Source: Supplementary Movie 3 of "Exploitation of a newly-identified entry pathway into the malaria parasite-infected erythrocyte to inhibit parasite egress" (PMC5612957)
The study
The authors grow Plasmodium falciparum in human erythrocytes and use live microscopy to ask how heparin, a large, highly charged sugar polymer, interacts with infected cells and with merozoites, the small invasive parasites released when an infected cell ruptures (egress).

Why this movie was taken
It follows one egress site, the place where an infected cell has released its merozoites and left remnants of its erythrocyte membrane. Parasites are the laboratory strain NF54, matched to a figure using 1 µg/ml FITC-heparin in calcium-containing culture medium at 37 °C in a sealed chamber; the movie's own legend was not available. Single panel: laser-scanning confocal fluorescence (green, FITC-heparin, showing where heparin is) over a grey transmitted-light DIC image. The printed clock runs from 1192.28 to 1559.96 s over 8 frames, on average about 53 s apart; what its zero marks is not stated. No scale bar is visible.

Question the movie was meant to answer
Where is labelled heparin found at an egress site, and does its distribution change with time?

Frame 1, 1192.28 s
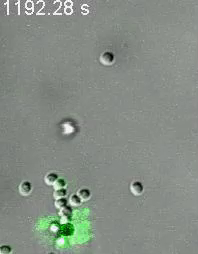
The system is a *Plasmodium falciparum* egress site. Inside an erythrocyte, one parasite divides into a schizont of roughly 16 to 32 merozoites. Proteases then open the surrounding vacuole and the weakened host membrane and cytoskeleton, and the merozoites scatter, normally invading new cells within minutes. What stays behind is erythrocyte membrane, often as a linked bunch of vesicles [PMC4233320], and a residual body packed with haemozoin. Heparin is known to block an early step of invasion, probably by binding MSP1 on the merozoite surface [PMC4344246], so FITC-heparin here tests which exposed surfaces bind it, the parasites or the host remnants.

Egress is already over in this frame. The small round bodies, some single and others in a chain and a pair, are probably released merozoites, although some, especially in the chain rooted at the remnants, could be membrane vesicles. No intact erythrocyte is in view for them to invade. Heparin is concentrated in an irregular patch at the base of the chain, and it extends over a dark body that may be the residual body. The patch probably marks collapsed membrane remnants. Pale round bodies lying on it show less label than the membrane around them, although their brightness can mask it. One chained body carries clear label and its neighbours little, while isolated bodies show faint label at most, so heparin seems to favour the remnants. The medium shows no visible label, so the patch must hold heparin well above its dissolved level. Whether this binding is stable, a single frame cannot say.

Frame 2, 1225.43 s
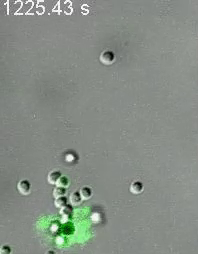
The egress site holds its heparin steady: over 33 s the FITC-heparin patch on the probable membrane remnants keeps nearly the same extent and brightness. Free heparin would diffuse out of an area this size within seconds, so the remnants are probably binding it. Bound molecules could still be exchanging with the medium, which a steady signal cannot exclude.

The same chained body stays labelled while its neighbours remain faint, which suggests a real difference in surface, perhaps adhering host membrane, rather than a passing fluctuation. The chain's tip sways slightly without the bodies separating, so they seem to adhere to one another. The isolated bodies barely move and stay largely unlabelled, as expected if they are stuck to the glass.

Two out-of-focus bodies now lie near the chain tip and beside the patch, where one lay farther away before. They probably drifted in the fluid above, but the gap is too long to match identities, and neither carries obvious heparin.

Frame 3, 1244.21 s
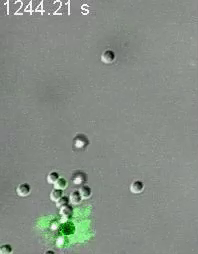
The membrane remnants keep their heparin while the bodies around them keep moving. The FITC-heparin patch around the dark body is essentially unchanged after another 19 s, as expected if heparin is held on an anchored structure.

The chain flexes as a linked string. Its base stays at the patch while the bodies above shift by a fraction of their diameter into a more zigzag line, and none detaches. The labelled body moves with its neighbours and keeps its signal, so the label belongs to that body and not to a fixed spot beneath it. Flexible contacts jostled by thermal motion would explain this, with no need for merozoite motility.

The two out-of-focus bodies change position most, one now lying above the pair. If they are merozoite-sized, diffusion could carry them this far, though their identities remain uncertain. Neither gains obvious heparin. One isolated body near the chain also shifts slightly, so it may be tethered loosely, not firmly stuck as I suggested.

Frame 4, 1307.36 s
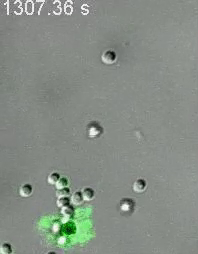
The remnants hold their heparin while unattached bodies nearby travel several body-widths. The FITC-heparin patch keeps its extent and brightness over another 63 s, making nearly two minutes in all, so the membrane is neither visibly losing label nor spreading it to its neighbours.

The chain has rearranged without breaking: its third body swings inward and looks flattened, probably because it is tilted or overlapped, and the zigzag straightens there. The labelled body stays second from the tip and still carries clear heparin, which supports a lasting surface difference. The pair also pivots but stays together.

One out-of-focus body has left the space above the pair, and a similar one now lies near the isolated body beyond it. If they are the same, diffusion could cover that distance in a minute, so no active motility is needed. Neither out-of-focus body gains obvious heparin. The isolated bodies move far less, which favours attachment to the glass, loose in some cases.

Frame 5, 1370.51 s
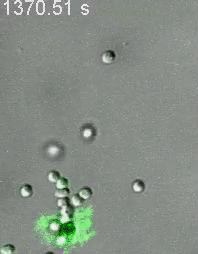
The egress site still keeps its heparin on the remnants, about three minutes in all, but the label has spread slightly within them. The weaker lobe of the FITC-heparin patch is more evenly filled, and a short extension now projects from the edge below the dark body, with the rest of the outline nearly unchanged. Remnant membrane may have unfolded or shifted, or a slight change of focus, which brightens the centres of most bodies, may have brought more of it into the optical section.

The chain stays joined to the patch. Its third body still looks flattened, through orientation, overlap or real deformation, and the bodies near the base now crowd together. The second body from the tip remains the clearly labelled one. The pair pivots again without separating.

The out-of-focus body beside the far isolated body is gone, and a more blurred one now lies just above the chain tip. If they are the same, it crossed six to seven body-widths, still within reach of diffusion for a merozoite-sized particle. It shows no clear heparin, but label on a body so far out of focus could go undetected in an optical section.

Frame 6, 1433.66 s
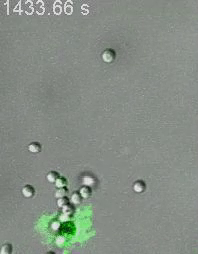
The remnants have now kept their heparin for four minutes. The FITC-heparin patch keeps its slightly enlarged outline, including the filled-in weaker lobe and the short extension, so the change has neither reversed nor gone on to break the membrane up. The membrane is acting as a stable binding surface, although bound and free heparin could still be exchanging.

The single body farthest from the egress site, without visible label until now, shows a faint tint of heparin. It is about as weak as that seen from the start on the single body beside the chain, so it is only a hint of binding.

A mobile body has come into the focal plane beyond the chain tip, probably the blurred one that was nearest. It carries no clear heparin, which is better evidence of an unlabelled surface than any blurred body can give. The other blurred body has probably drifted down beside the pair, where contact cannot be judged because it lies at another height.

The chain's third body looks rounder again, so its flattening was probably tilt or overlap, not lasting deformation. Its labelled neighbour keeps its heparin, and the chain stays joined to the patch.

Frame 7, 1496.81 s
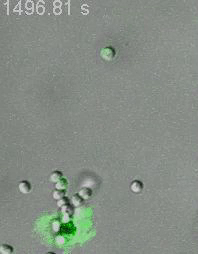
The remnants keep binding heparin after five minutes, but one isolated body now clearly carries label too. The patch keeps its extent. It looks somewhat paler, but the bodies and printed clock have lost contrast as well, so this is not evidence of heparin loss. The single body farthest from the egress site, only faintly tinted a minute ago, now shows distinct FITC-heparin, strongest on one part of its face. It touches no labelled membrane, so direct transfer from the patch is unlikely. It may have bound heparin from the medium, or it may have turned or changed height and brought existing label into the optical section. The other isolated bodies also look different in focus but gain no label, so a focus shift of the whole field would not by itself explain it.

On the chain's labelled body, heparin is clearest along one side. A local patch, such as adhering host membrane, would look like this, but that is also the shaded side, where a fluorescent overlay shows best. The chain stays anchored and the pair pivots without separating.

The body that was in focus beyond the chain tip is gone, so it was probably only passing through the focal plane. The one above the pair is more blurred, so it has probably moved farther from focus and is not stably attached.

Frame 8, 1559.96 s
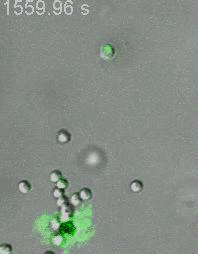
The remnants end the sequence still loaded with heparin: the FITC-heparin patch keeps its area after just over six minutes, with the fuller weaker lobe and the short extension still present. It looks paler than at the start, but the rest of the picture has lost contrast too and the label over the dark body is as strong as ever, so heparin loss is not shown. This is stable retention at the population level, though single molecules may still exchange with the medium. The pale bodies lying on the patch still carry little label, now without being bright enough to mask it, which strengthens the case that heparin prefers the membrane around them.

The far isolated body keeps its label, now stronger and concentrated on part of its face, so the signal was probably not a brief artefact. It may be gaining heparin from solution, or turning or changing height so that an already labelled area, perhaps attached membrane, enters the optical section. It has itself shifted by a fraction of its width, so either is possible. Either way, label is not confined to the remnants.

A body has come into focus beyond the chain tip without clear heparin. A blurred one now lies above the pair, at a distance; if it is the one last seen close to them, it was not attached. Another, very blurred, is just entering the far edge of the field. The chain stays anchored, and its labelled member still carries heparin.

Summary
The system is a *P. falciparum* egress site after an infected erythrocyte has ruptured, leaving probable host membrane, a dark body that may be the haemozoin-filled residual body, and round bodies that are probably merozoites. From 1192.28 to 1559.96 s the remnants, including the dark body, hold FITC-heparin well above the level in the medium. The patch is about four body-widths across, plausible for a collapsed erythrocyte if the bodies are merozoites, which measure about 2.0 by 1.4 µm [PMC4184798]. From 1370.51 s its weaker lobe is more filled in and a short extension projects from its edge; both last to the end, through membrane movement or a change of focus. The patch looks paler late on, but the printed clock and the bodies lose contrast too, so loss of heparin is not shown. A chain of bodies flexes but stays joined to the patch, and its second member from the tip keeps its label. Unattached bodies drift past without clear heparin, over distances that diffusion can explain. One isolated body gains label, faint at 1433.66 s, clear at 1496.81 s and stronger at 1559.96 s. No erythrocyte is in view, so invasion cannot be assessed.

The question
Heparin is found mainly on the probable erythrocyte membrane remnants, in every frame. Less lies on one chained body, and most other bodies show little or none, including pale bodies lying on the patch and those in focus beyond the chain tip at 1433.66 and 1559.96 s. The overall distribution is stable for six minutes, apart from modest filling-in and extension of the patch by 1370.51 s and growing label on one isolated body from 1433.66 s. The movie answers the question partly. Preference for remnants and lasting retention are clear, but there is no membrane marker, no view of the initial binding and no control for focus. In Supplementary Movie 2 of the same paper, label appears at the rim of an infected cell about 10 s before it bursts, then brightens abruptly at rupture while escaping bodies reach beyond the labelled area, which agrees with a preference for the remnants. Neither movie shows which molecules bind heparin or whether bound heparin exchanges with the medium.

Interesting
The isolated body that gains heparin does so away from the patch, while the other isolated bodies do not. It might have become permeable or exposed new binding sites, or turned or changed height to reveal existing label. I am fairly sure the signal appears, but unsure why. Z-stacks with a viability dye and a merozoite-surface marker would separate these explanations.

One chained body keeps heparin while its neighbours stay faint. It may carry host membrane or an exposed parasite ligand. I am confident of the difference, but not its source; that the label sits on one side is uncertain, because the shaded side of a body shows the overlay best. Labelling erythrocyte membrane before egress, and staining apical proteins afterwards, would test both.

The chain and pair stay joined while flexing, which suggests adhesion between bodies or an invisible membrane tether. The chain could also include linked vesicles of host membrane, the form in which the erythrocyte membrane often ends after egress [PMC4233320]. I am confident they remain linked, but heparin's role is unknown. Counting clusters with and without heparin, imaging a membrane dye and pulling on chains with optical tweezers would test this.

